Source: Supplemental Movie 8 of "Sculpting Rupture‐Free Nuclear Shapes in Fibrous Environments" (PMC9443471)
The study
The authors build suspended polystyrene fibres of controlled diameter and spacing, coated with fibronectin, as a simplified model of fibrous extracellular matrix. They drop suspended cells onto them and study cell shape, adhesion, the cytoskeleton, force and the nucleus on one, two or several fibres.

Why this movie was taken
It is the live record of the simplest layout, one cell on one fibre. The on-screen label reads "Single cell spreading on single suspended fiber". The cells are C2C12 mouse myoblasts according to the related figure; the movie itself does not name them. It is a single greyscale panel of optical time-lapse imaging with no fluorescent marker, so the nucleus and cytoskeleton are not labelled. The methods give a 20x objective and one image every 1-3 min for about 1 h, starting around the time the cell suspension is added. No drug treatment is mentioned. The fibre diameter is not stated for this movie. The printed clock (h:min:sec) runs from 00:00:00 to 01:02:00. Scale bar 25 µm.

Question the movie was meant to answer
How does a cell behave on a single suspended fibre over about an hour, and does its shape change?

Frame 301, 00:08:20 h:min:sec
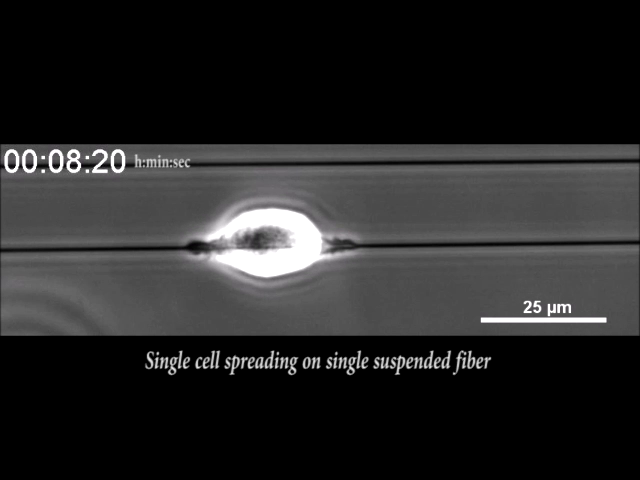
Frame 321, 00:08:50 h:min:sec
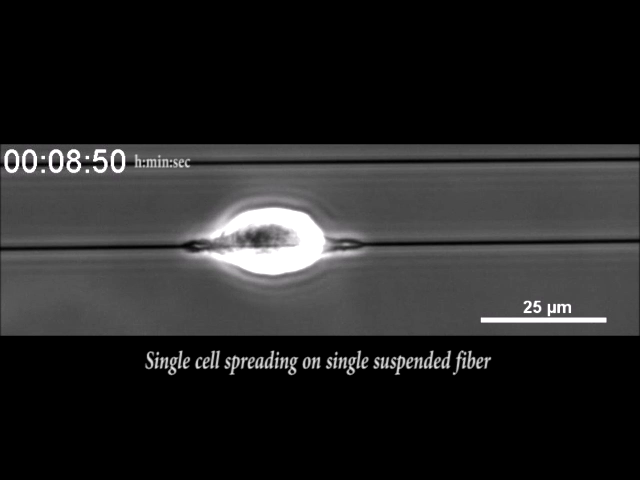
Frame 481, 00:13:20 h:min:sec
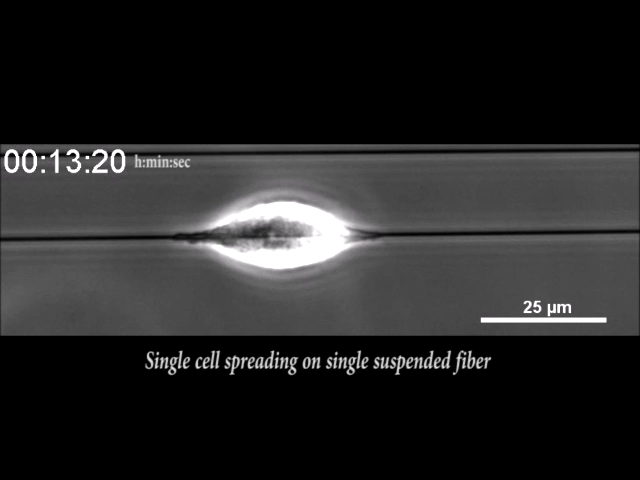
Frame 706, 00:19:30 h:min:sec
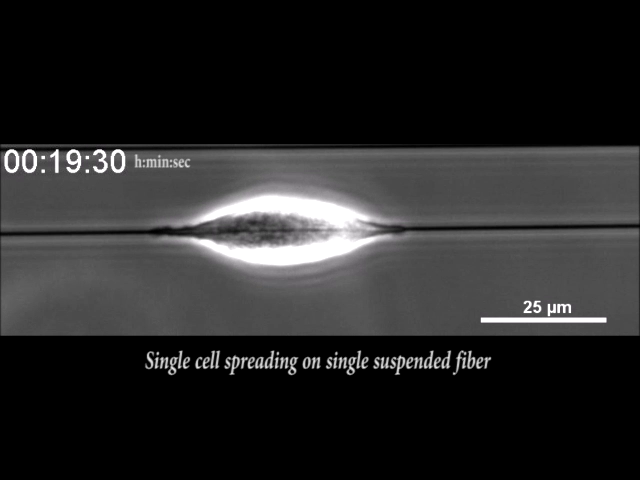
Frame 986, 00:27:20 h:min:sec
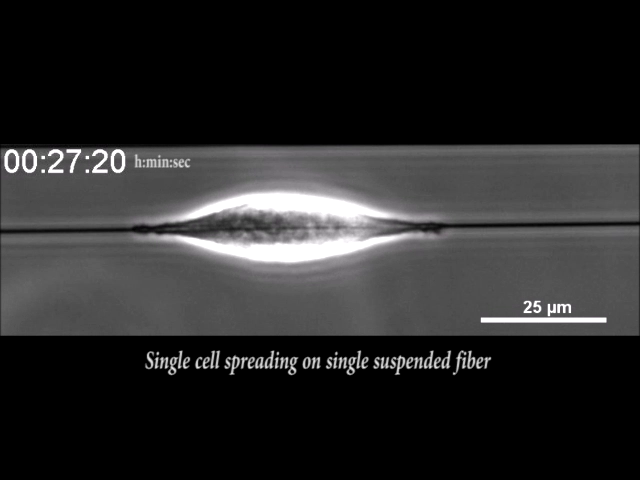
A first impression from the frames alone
Elongation is almost linear over 54 min: bursts and stalls cancel out around a steady 1.3-1.4 µm/min. Spans in the notes are 35 µm (8:20), 42 (13:20), 51 (19:30), 62 (27:20), 74 (31:20), 78 (39:20), 88 (47:10), 97 (55:00) and 108 (1:02:00). A straight line from first to last, about 1.36 µm/min, passes within about 2 µm of every point except 31:20. That point is about 8 µm ahead, after a 3 µm/min burst. The next 8 min run at only about 0.5 µm/min and bring the cell back to the line. There is no lasting slowdown although the span triples, whereas area spreading on flat substrates usually slows. Inference: a steady supply may set the mean rate, such as membrane delivery, actin monomer, or volume drawn from the body, with local bursts overspending it. Random bursts with no long-range compensation could also give this line by chance in one cell. The notes describe episodes but not this steady mean.

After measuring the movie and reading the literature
Cell on one fibre lengthens without clear slowing
A cell on one thin fibre grew from about 37 to 109 µm in 54 minutes along a roughly straight line, but one noisy track cannot rule out a gradual slowdown, and its spurts and pauses were not shown to cancel out better than chance.

What the evidence does not show comes first. The claim needs a test for slowing, a test that bursts are repaid, more cells, and interference with supply. The slowing test found no trend but is weak: a rate falling by half the mean would be missed about four times in five. The repayment test came out negative and is also weak. The supply test cannot be run on this movie.

What is seen: a myoblast on one suspended fibre becomes a spindle with a process at each end. I collapsed the movie to 373 distinct time points, straightened the drifting fibre and tracked both tips. The first reader's spans hold within about 2 µm. Length rises from 36.6 µm at 8:20 to 108.8 µm at 62:00, about 1.32 µm/min, straying up to about 5 µm. A gentle bend fits equally well. The highlighted burst and lull are milder than described (2.45 and 0.88 µm/min). The window begins after a 3.66 µm/min phase, so an early slowdown is present.

Some bursts are doubtful. Gains of 3.5 and 4.2 µm coincide with abrupt changes in the record near 16.8 and 45.8 min, where the whole process alters between neighbouring images. A pause or refocus could do this. Removing such windows leaves the mean slope (1.38).

Repayment is not supported. The track hugs its line no better than its own shuffled steps (P 0.23 to 0.48), and fast steps precede slow ones only slightly (P 0.11), less with jumps removed (P 0.26). Movie 9 gives P 0.07 from manual readings. The two tips are mildly correlated, not opposed.

A roughly straight rise appears in 2 of 2 single-fibre cells, the second at 1.40 µm/min. It is not general: of three two-fibre cells measured, one is steady, one slows four-fold and one accelerates.

The flat-surface comparison in the note sets length against area. Halo-inclusive area in this cell slows at two of three thresholds with P below 0.05 (third P 0.08), and the paper's single-fibre area curve also bends (Figure S10b, n=15). The paper plots final length against diameter; I found no length-time curve. Whether length and area truly part company was not tested.

The nearest separate study opened, on glioma cells on single fibres, reports circularity kinetics and protrusion cycles. What remains is a modest two-cell description. That a constant-sized front lets length continue is inference; a supply limit is untested.

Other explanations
(1) Elongation really decelerates but looks straight in a noisy window: about 27%. For: 3.66 µm/min at 5-8 min, then 1.49 (8-35) and 1.21 (35-62); bent fits; low power. Against: 1.60 at 50-62 min in Movie 8 and no late slowing in Movie 9.
(2) A limiting supply sets the mean and bursts overspend it: about 8%. For: mildly negative lag-1 in 2 of 2 cells. Against: not significant in either; straightness no better than shuffled; tips not opposed; jump removal weakens it (-0.15). Nothing here measures supply.
(3) Recording artefact makes the pattern: about 5% for the overall rise, but it may make some individual bursts. Drift is registered out and repeats collapsed; jump windows account for 10.2 of 72.2 µm. Jumps near 16.8 and 45.8 min coincide with larger-than-usual gains, and the tip at 31-34 min is threshold-sensitive by about 3 µm. Unrecorded time, if any, would make some rates too high.

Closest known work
Nearest opened: PMC9443471 (source), same cells and assay, area and circularity with time but not length. Nearest separate paper opened (passages): PMC9982589, U251 glioma cells spreading on single suspended 135 and 500 nm fibres, circularity time constants, and protrusion length cycles with speed and fluctuating growth; same geometry, different cell, no tip-to-tip rate over an hour in the passages read. PMC6310885 (passages): flat-substrate area spreading, fast then slow, more linear under some conditions. PMC11062138 (passages): review of 1D lanes with steady and oscillating protrusions and stick-slip. Not opened, abstracts only: PMC12293061 (axons at constant speed on micropatterns), PMC10497540 (protrusion coiling). Left as new: only the numerical length-time description of two single-fibre myoblasts.

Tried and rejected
High-threshold and narrow-gap tip tracking and a right-hand template that failed near the image edge after 53 min, replaced in a check. First Movie 9 script out of memory. Scale search for Movies 2 and 3 returned nothing; their scales (about 2.2 and 2 px/µm) are by eye, so absolute rates are approximate. Choosing a growth law by residual size rejected: residuals are autocorrelated. Withdrawn on review: that tips do not jump with brightness changes, and that the trend test shows no slowdown. Not possible here: more single-fibre cells, longer records, membrane or Arp2/3 inhibition.

